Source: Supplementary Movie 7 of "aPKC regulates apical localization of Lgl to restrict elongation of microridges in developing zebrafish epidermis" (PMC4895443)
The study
The authors examine microridges, actin-based protrusions that form a maze-like pattern on the apical surface of the periderm, the outermost layer of the zebrafish epidermis. They test what the cell polarity regulators aPKC and Lgl, and non-muscle myosin II, do in forming them.

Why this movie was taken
It is part of the live description of microridges over development, with wild-type siblings filmed over the same period for comparison. Shown are peridermal cells of an anaesthetised has/apkc mutant embryo (lacking aPKC lambda/iota function), 27-30 h post fertilization. Clones of cells express LifeAct-TagRFP from an injected plasmid; it labels F-actin, shown in white on black, so unlabelled areas may be non-expressing cells. Confocal time-lapse, 63x objective, one frame per 12 min, about 15 frames, played at 6 frames per second. Single panel, no printed clock or scale bar. The yellow box appears to mark the area enlarged in Supplementary Movie 8.

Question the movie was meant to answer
How do the length, arrangement and connections of microridges behave over about 3 h in peridermal cells lacking aPKC function?

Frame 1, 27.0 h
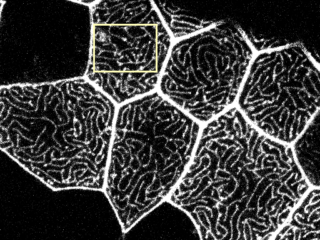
The periderm is a sheet of flattened, tightly joined cells covering the zebrafish embryo, and each cell folds its apical membrane over F-actin into microridges. From other work, these ridges are packed with branched actin and are thought to grow partly by fusion of short, peg-like protrusions; they probably help hold mucus and store surface membrane. In many epithelia, apical aPKC phosphorylates Lgl and keeps it off the apical cortex. Without aPKC lambda/iota, Lgl could persist apically and, perhaps through non-muscle myosin II, alter how ridges elongate. The movie asks whether ridges in such cells keep lengthening, joining or rearranging.

At 27 h the mutant cells already carry an extensive ridge system. LifeAct reveals many long, winding ridges, some bending back on themselves or apparently meeting at branches, alongside shorter rods and bright puncta that may be pegs or ridge tips. Ridges run parallel in local patches, and in one cell they curl around the centre, but order varies between neighbours. The cells remain polygonal with continuous, F-actin-rich borders, so the sheet looks intact here despite the mutation. Dark neighbours probably lack the reporter rather than ridges. One frame cannot show whether these ridges are stable, and judging their length as abnormal requires the wild-type siblings.

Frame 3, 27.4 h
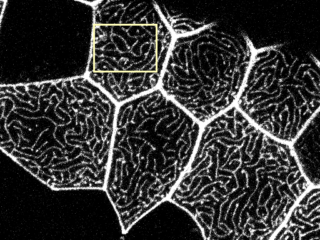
The mutant cells are remodelling their microridges within minutes while their junctions hold still. The same neighbours keep the same borders and vertices, yet inside them many short ridges change shape or partners between one 12-min sample and the next. The maze is not redrawn wholesale: a good part of each cell's pattern carries over from sample to sample. In the boxed area, short, broken ridges give way to longer, smoother curves. The large cell on the left instead keeps one long ridge, recognisable since 27.0 h, that crosses its sparser centre and bends downward beside loose rods and puncta, probably pegs. The cell below the boxed one still has short pieces in its thinly ridged middle, so lengthening is not uniform. The whorled cell keeps its concentric order although its ridges shift.

Ridges have probably joined and split as their actin turned over. In other zebrafish periderm work, non-muscle myosin II minifilaments promote such fusion and fission (PMC10238495), but myosin is not visible here, and the sampling is too coarse to follow most short ridges. The border fading at the upper edge probably reflects tissue curving out of focus, not junction loss.

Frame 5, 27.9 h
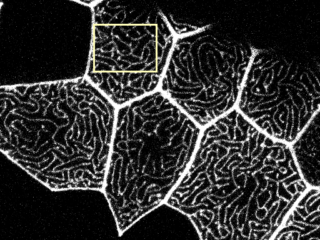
Some mutant cells are aligning their microridges into longer arrays, while others only exchange them. In the whorled cell, the nested arches already present at 27.0 h become clearer and better separated by 27.6 h and are still recognisable at 27.9 h. Beneath them, the puncta and short pieces near the lower border give way to longer ridges that curve along it. That is what end-to-end fusion would produce, though growth of single ridges is also possible. The large cell to the left keeps its long winding ridge throughout, so a long ridge can outlast several samples while shorter ones around it turn over.

Connection is not only linear. In the large lower-right cell one ridge has closed into a small ring by 27.9 h, and near the cell's corner vertex ridges seem to meet its border like rungs. The cell to its left keeps a sparse, fragmented middle, while long ridges line its side. Probably local actin turnover and cortical tension differ within one apical surface. Junctions stay in place.

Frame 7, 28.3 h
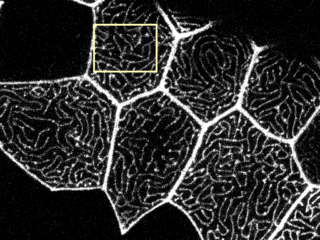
The mutant cells are exchanging ridge connections in both directions, with no net lengthening evident across the sheet. In the whorled cell, the nested arches persist through the interval, and the innermost one bends into a tighter hook. Below them, the long curves along the lower border are partly replaced by shorter pieces and puncta, so joining there was one phase of a reversible process.

In the large lower-right cell, the small ring that had closed by 27.9 h is replaced by an open hairpin in the same place by 28.3 h. Opening of the loop would explain this, but 12-min sampling cannot prove that the hairpin is the same ridge. Close to the cell's corner vertex, ridges still seem to touch the border, although the contacts are rearranged. The neighbouring cell's sparse middle gains puncta, perhaps new pegs or ridge fragments.

Stable arches beside changing ridges suggest that actin turnover or cortical tension varies locally within one apical surface. Even without aPKC function, long ridges remain dynamic.

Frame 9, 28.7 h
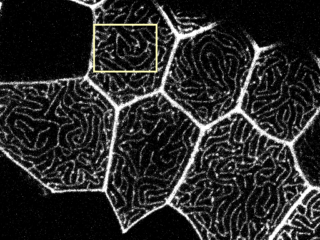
The mutant cells are now building longer ridges where they had been fragmented, most clearly in the cell below the boxed one. The puncta scattered through its middle at 28.3 h become fewer by 28.5 h as thin, longer ridges appear there, and these remain at 28.7 h in altered arrangements. Pegs or fragments probably fused or elongated into ridges, although loss of some puncta and separate ridge growth would look similar. In its lower corner, ridges reorganise into nested bends that follow two cell borders, suggesting that the edge or neighbouring ridges guide alignment.

The large left-hand cell replaces a bright F-actin cluster with a curled ridge by 28.5 h, which persists; a three-way contact now lies beside it. The whorled cell again keeps its arches, while the lower-right cell rearranges hairpins into a loop-like ridge around a shorter one. Lengthening thus remains local, and losing aPKC function has not frozen the network.

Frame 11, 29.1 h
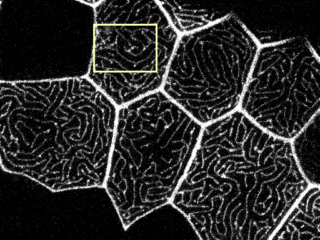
The mutant cells keep trading ridge order between regions, with some arrays lengthening as others break up. In the whorled cell, the nested arches narrow into long, near-parallel folds by 28.9 h, and by 29.1 h longer curves following the lower border replace many of the puncta and short pieces beneath them. The boxed cell likewise gathers ridges into arcs around a curl, and the lower-right cell now carries long, sinuous ridges where its loop stood. The cell below the boxed one goes the other way: its middle is again broken into short, kinked pieces around a sparse centre, so the lengthening at 28.7 h did not last there.

The left-hand cell gives the clearest candidate for a fusion. In its sparse centre, a hairpin and a separate rod that lay apart at 28.7 and 28.9 h meet in a Y by 29.1 h, while the three-way contact beside its curl is lost.

The same cell begins to change shape: between 28.9 and 29.1 h its outer border bows outward, deepening the cell by about 30% where it leaves the view. Its opposite border and the neighbouring vertices barely move, so a focal shift alone is an unlikely cause. The upper border's return into view still supports tissue curvature, rather than junction loss, as the cause of its fading.

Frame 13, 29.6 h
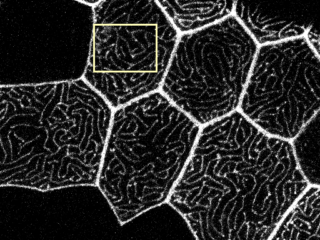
The left-hand mutant cell is probably being stretched outward, and its ridges are reorganising as its shape changes. Its lower border swings out and flattens, leaving the cell about half as deep again at the edge of the view as at 28.9 h. The vertices on this side of the sheet jump leftward by 29.4 h, whereas those farther right barely move, which argues against simple drift. Pulling or shape change in the unlabelled neighbours could explain it. The cell below the boxed one is also drawn out sideways at its lower end, and its pointed tip begins to retract.

Ridges that had curved around the left-hand cell's lower edge are replaced by straighter, oblique ones by 29.4 h, which persist. The Y in its sparse centre has come apart by then, leaving a short isolated piece beside the rod, as expected of breakage soon after fusion. Its curl tightens and loosens again beside a tangle of short, branched ridges, yet the long ridge across its centre survives the deformation.

In the boxed cell, the curl opens and leaves short rods in its middle, but longer arcs still run around them. The whorled cell keeps its nested folds, and sinuous ridges remain long in the lower-right cell. Ridge breakage and lengthening therefore still coexist without aPKC function.

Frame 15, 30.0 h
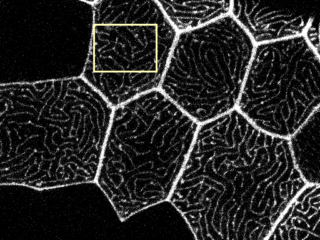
The mutant cells are still taking ridges apart and rebuilding them, but the changed cell shapes are kept. The left-hand cell's outer border stays where it had swung to, so the stretch has stopped without recoiling. The tip of the cell below the boxed one keeps retracting, and by 30.0 h that cell is about 10% shorter than at 27.0 h and wider at its lower end. These cells change shape without any visible loss of their shared junctions.

In the cell right of the whorled one, an arched ridge near their shared border gives way to bright puncta by 29.8 h, and longer ridges occupy the patch by 30.0 h. The puncta are probably ridge fragments that rejoined, though new peg growth could contribute. In the left-hand cell, the tangle resolves into stacked, parallel ridges inside the arcs that line its border. The cell below the boxed one regains longer curves through its middle and concentric bends in its lower corner. The whorled cell keeps its long folds, and the boxed cell carries long oblique ridges at 29.8 h that look fainter and more broken at 30.0 h, partly because the reporter has dimmed.

After 3 h without aPKC function, ridges are long in places but still reconnecting. Wild-type cells filmed at the same age carry mostly puncta and short rods, so these ridges do look abnormally long.

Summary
Periderm cells fold their apical membrane over F-actin into microridges, framed by F-actin-rich junctions. In this aPKC mutant, the ridge system is already extensive at 27.0 h and is remodelled for the next 3 h within a stable set of neighbours. Much of each cell's pattern carries over from one 12-min sample to the next, but little of it survives two hours in most cells. The whorled cell keeps nested arches that sharpen into long folds by 28.9 h. In the lower-right cell a small ring closed at 27.9 h has given way to a hairpin by 28.3 h, and long, sinuous ridges occupy the cell by 29.1 h. The cell below the boxed one gains longer ridges at 28.7 h, is broken into short pieces at 29.1 h, and regains longer curves by 30.0 h. In the left-hand cell, a hairpin and a rod meet in a Y at 29.1 h and are apart again by 29.4 h. That cell also bows outward between 28.9 and 29.4 h and keeps its new shape. Local fusion and fission of ridges, driven by actin turnover and probably cortical tension, best explain these reversals, but myosin and tension were not imaged.

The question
Cells lacking aPKC function carry many long ridges from the start (27.0 h), and these bend, align and exchange connections throughout. Wild-type cells filmed over the same ages carry mostly puncta and short rods, with longer ridges appearing in only some cells, so the mutant ridges look abnormally long. This fits the reported role of aPKC in restricting ridge elongation by controlling apical Lgl and myosin II (PMC6704121), although only a few cells are compared and their positions on the body may differ. Long does not mean frozen: connections are reversible (the ring, 27.9 to 28.3 h; the Y, 29.1 to 29.4 h), and length changes locally in both directions (cell below the boxed one, 28.7 to 30.0 h). There is no sheet-wide trend in length once the dimming of the reporter, to about half, is allowed for. Some arrangements persist: the whorled cell's nested folds for the whole 3 h and one long ridge in the left-hand cell for at least 2.5 h. Sampling every 12 min rarely allows short ridges to be followed, and focus or signal changes can mimic breakage.

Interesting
First, the whorled cell keeps and tightens its concentric order (27.0, 29.1, 30.0 h) while the ridges below it change, and the left-hand cell's long ridge outlasts the deformation of its cell. Ridge packing may retain a pattern beyond the life of individual ridges. I am confident of the persistence, not of the cause. Tracking at shorter intervals, with local photobleaching of LifeAct, would separate stable ridges from replaced ones.

Second, ridges in the lower-right cell seem to join its border like rungs near one vertex, from 27.4 to at least 28.7 h. Junctional actin might seed or capture ridges. Confidence is low, because close contact could look like joining. Super-resolution imaging with a membrane and junction marker would test it.

Third, the cell below the boxed one repeatedly has a sparse centre (27.0, 27.9, 29.1 h), while ridges line its borders. Tension or actin supply may differ across one apical surface. I am fairly sure of the sparseness, though a curved surface leaving focus could contribute.

Fourth, the left-hand cell's outward swing comes with straighter, oblique ridges along the moved edge (29.4 h). Stretch may align ridges, but this is one cell and one event. Labelling the neighbours, a myosin reporter and laser cuts of the cortex would test it.

